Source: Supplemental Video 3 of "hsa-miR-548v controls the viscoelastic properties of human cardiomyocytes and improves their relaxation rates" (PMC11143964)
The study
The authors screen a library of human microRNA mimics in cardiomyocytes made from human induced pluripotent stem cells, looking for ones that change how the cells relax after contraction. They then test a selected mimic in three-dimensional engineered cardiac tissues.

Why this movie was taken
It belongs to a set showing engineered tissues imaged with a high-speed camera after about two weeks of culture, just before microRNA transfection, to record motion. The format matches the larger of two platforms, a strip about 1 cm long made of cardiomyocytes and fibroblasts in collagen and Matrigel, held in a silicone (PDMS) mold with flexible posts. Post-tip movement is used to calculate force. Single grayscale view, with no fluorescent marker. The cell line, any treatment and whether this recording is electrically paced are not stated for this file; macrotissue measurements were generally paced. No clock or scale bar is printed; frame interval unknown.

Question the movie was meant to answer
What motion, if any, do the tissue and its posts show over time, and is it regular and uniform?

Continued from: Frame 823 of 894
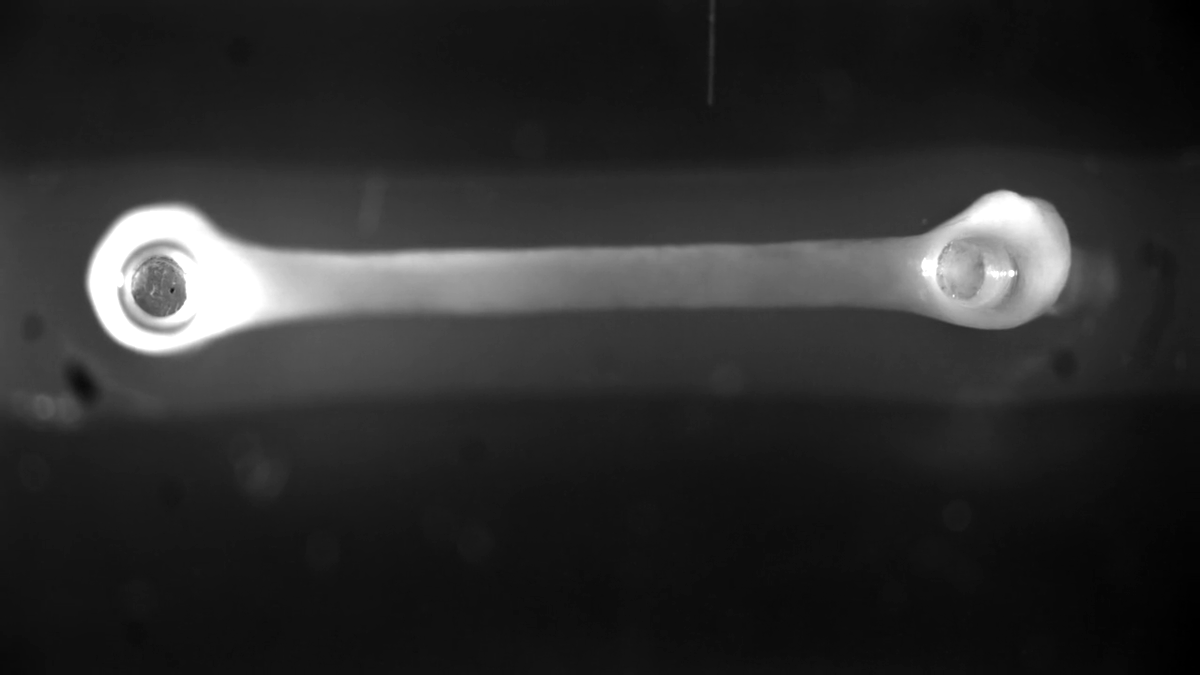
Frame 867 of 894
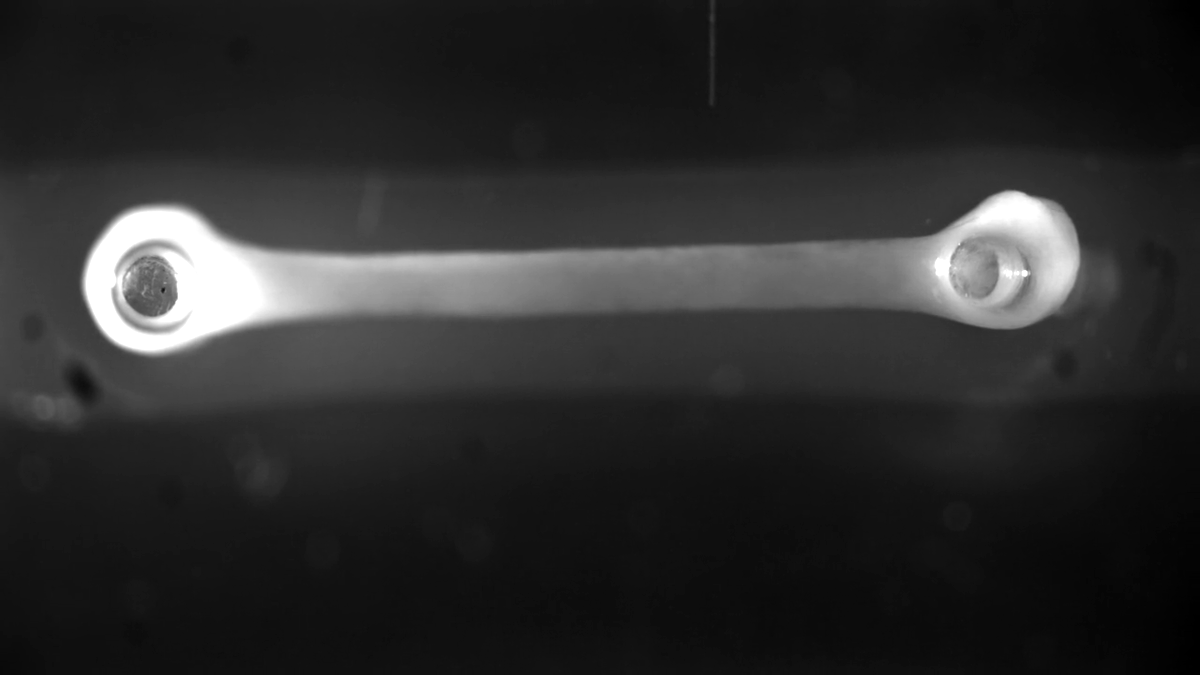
The strip relaxes from its thirteenth beat and holds diastole, so the early arrival of that beat did not leave the muscle tense. About 30% of the shortening is already given back by frame 830, roughly 80% by 838 and nearly all by 845, as expected when falling calcium lets cross-bridges detach and the bent posts stretch the muscle. From peak to near rest takes about 20 frames, close to the twelfth beat despite the shorter rest beforehand. The shaft beside the off-centre post, which shortened late, also lets go a few frames late, so relaxation follows the same order as activation.

At frame 823 the tips had closed by about 2.5% of their distance, only about 2% less of a stroke than most beats. In other heart tissue, an early beat is often weaker because calcium release has not fully recovered; here it probably had.

Both ends hold almost still through frame 867, so another interval as short as 57 frames is ruled out. Onset near 874-878 would mark a return to 66, and near 886-892 another long pause; pacing remains unresolved.

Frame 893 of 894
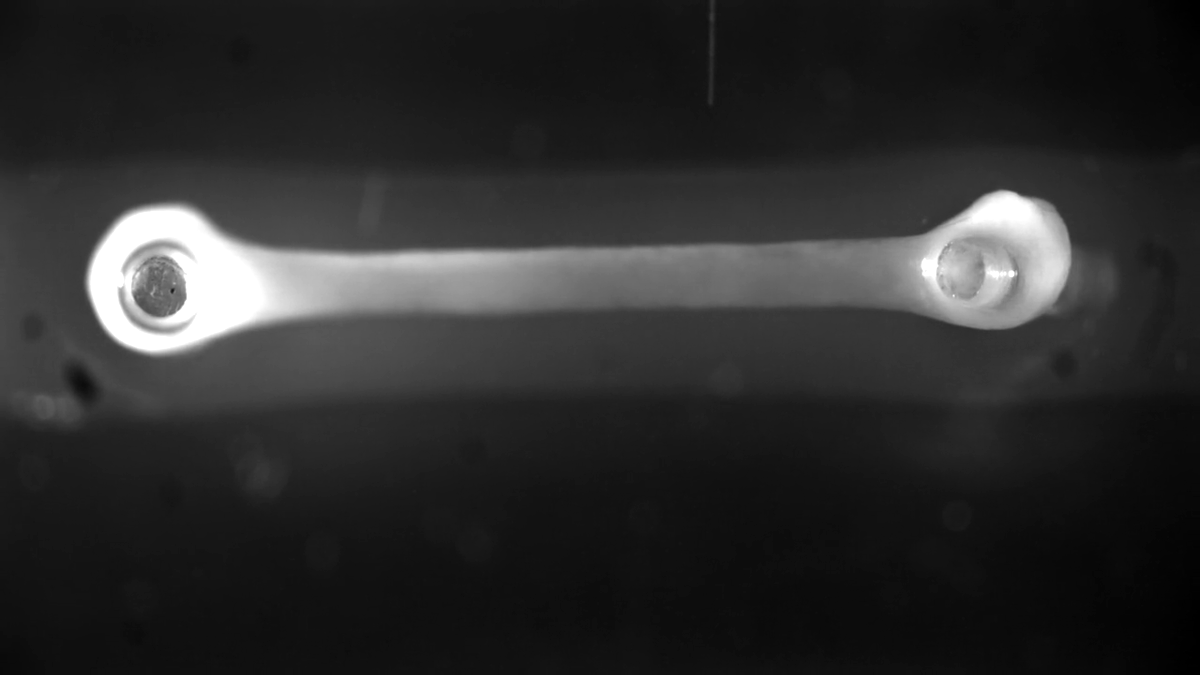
The strip starts a fourteenth beat just before the recording ends. Both post tips hold diastolic length through about frame 880, edge inward by 884, and most of their travel comes by 889. Movement then slackens to 893, so cross-bridge recruitment is probably nearing its plateau, though the peak may lie beyond the recording. The tips have closed by roughly 2.5%, similar to earlier beats.

Onset comes about 72 frames after the thirteenth, between my two forecasts and about 10 frames late for a schedule carried over from the eleventh beat. The two ends of the shaft start close together again, without the clear lead beside the opposite post, so the usual initiation order has returned. Together these fit a usual pacemaker that was reset by the two intruding beats and then resumed control. Unreliable capture remains possible without a stimulus record.

Across the movie, both ends share each stroke, though with unequal travel. Contraction and relaxation repeat closely while timing and order vary in a few beats, suggesting that initiation is less stable than the muscle's coupled response, with each visible relaxation finishing before the next beat.

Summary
Human cardiomyocytes and fibroblasts form one muscle strip that works as a tethered spring-loaded motor. In such tissue, calcium released after an action potential lets myosin pull on actin; as calcium is removed, the bent posts re-lengthen the weakening muscle. Calcium and voltage are not imaged here.

The strip makes thirteen complete contractions and begins a fourteenth, with onsets near frames 5, 88, 154, 216, 283, 350, 417, 483, 543, 610, 675, 754, 810 and 882. Both tips move in together, closing about 2.5-2.6% of their separation at each peak, while the shaft itself shortens about 1.6%. From the second beat on, shortening takes about eight frames and relaxation about thirteen, followed by a lingering tail and some 30 frames of rest. The tissue regains the same length each time, so no residual tension accumulates visibly. Most beats follow the last by 65-67 frames. Four beats (fourth, ninth, twelfth and thirteenth) come off schedule, and in those the end of the shaft beside the opposite post shortens first. A second initiation site near that post would explain both features.

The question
The movie answers this partly. Motion is clear: the whole strip shortens repeatedly along its axis and both posts bend toward each other (compare frames 463 and 225). It is not fully regular. Intervals from the second beat to the eleventh are 60-67 frames, then 78, 57 and 72; the first, about 84, is doubtful because the first beat is stretched in time. Motion is nearly uniform in timing at the posts, but not in size: the off-centre post's tip travels about 1.5 times as far as the other, and its collar about twice as far. Along the shaft, displacement is graded from one collar to the other, with no long stretch seen to be passive, though mid-shaft tracking is noisy. Without a frame interval, scale, post stiffness or stimulus record, rate, force and pacing remain unknown.

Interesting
1. Off-schedule beats run the other way. In the fourth, ninth, twelfth and thirteenth beats the shaft beside the opposite post leads by two to five frames; in the other clearly recorded beats the two ends are nearly level or the off-centre end leads by up to two or three frames. Engineered tissue excited from one end does carry a wave to the other [PMC8828044]. I am fairly confident in the changed order and less so that it marks a second pacemaker. Optical voltage mapping would test it.

2. After the early fourth and ninth beats the next interval is an ordinary 66-67 frames, so the rhythm resets instead of keeping an external schedule. This favours spontaneous beating, which varies from beat to beat in similar collagen-Matrigel strips [PMC6894319], but such strips can also lose capture when paced, and the margin is only a few frames. A synchronized stimulus record, or stimulation switched off, would decide. Beat strength hardly follows these changes: the twelfth and thirteenth strokes are only 2-4% smaller.

3. The first contraction lasts 27 frames at half height against 17 later, with the same peak. Stretching an average later beat about 1.5-fold reproduces its rise, fall and tail. Slow calcium removal alone should not slow the rise equally, so uneven frame timing at the start is likely; it would also shorten the long first interval to about 67 frames. Original timestamped frames should be checked before reading any physiology into that beat.

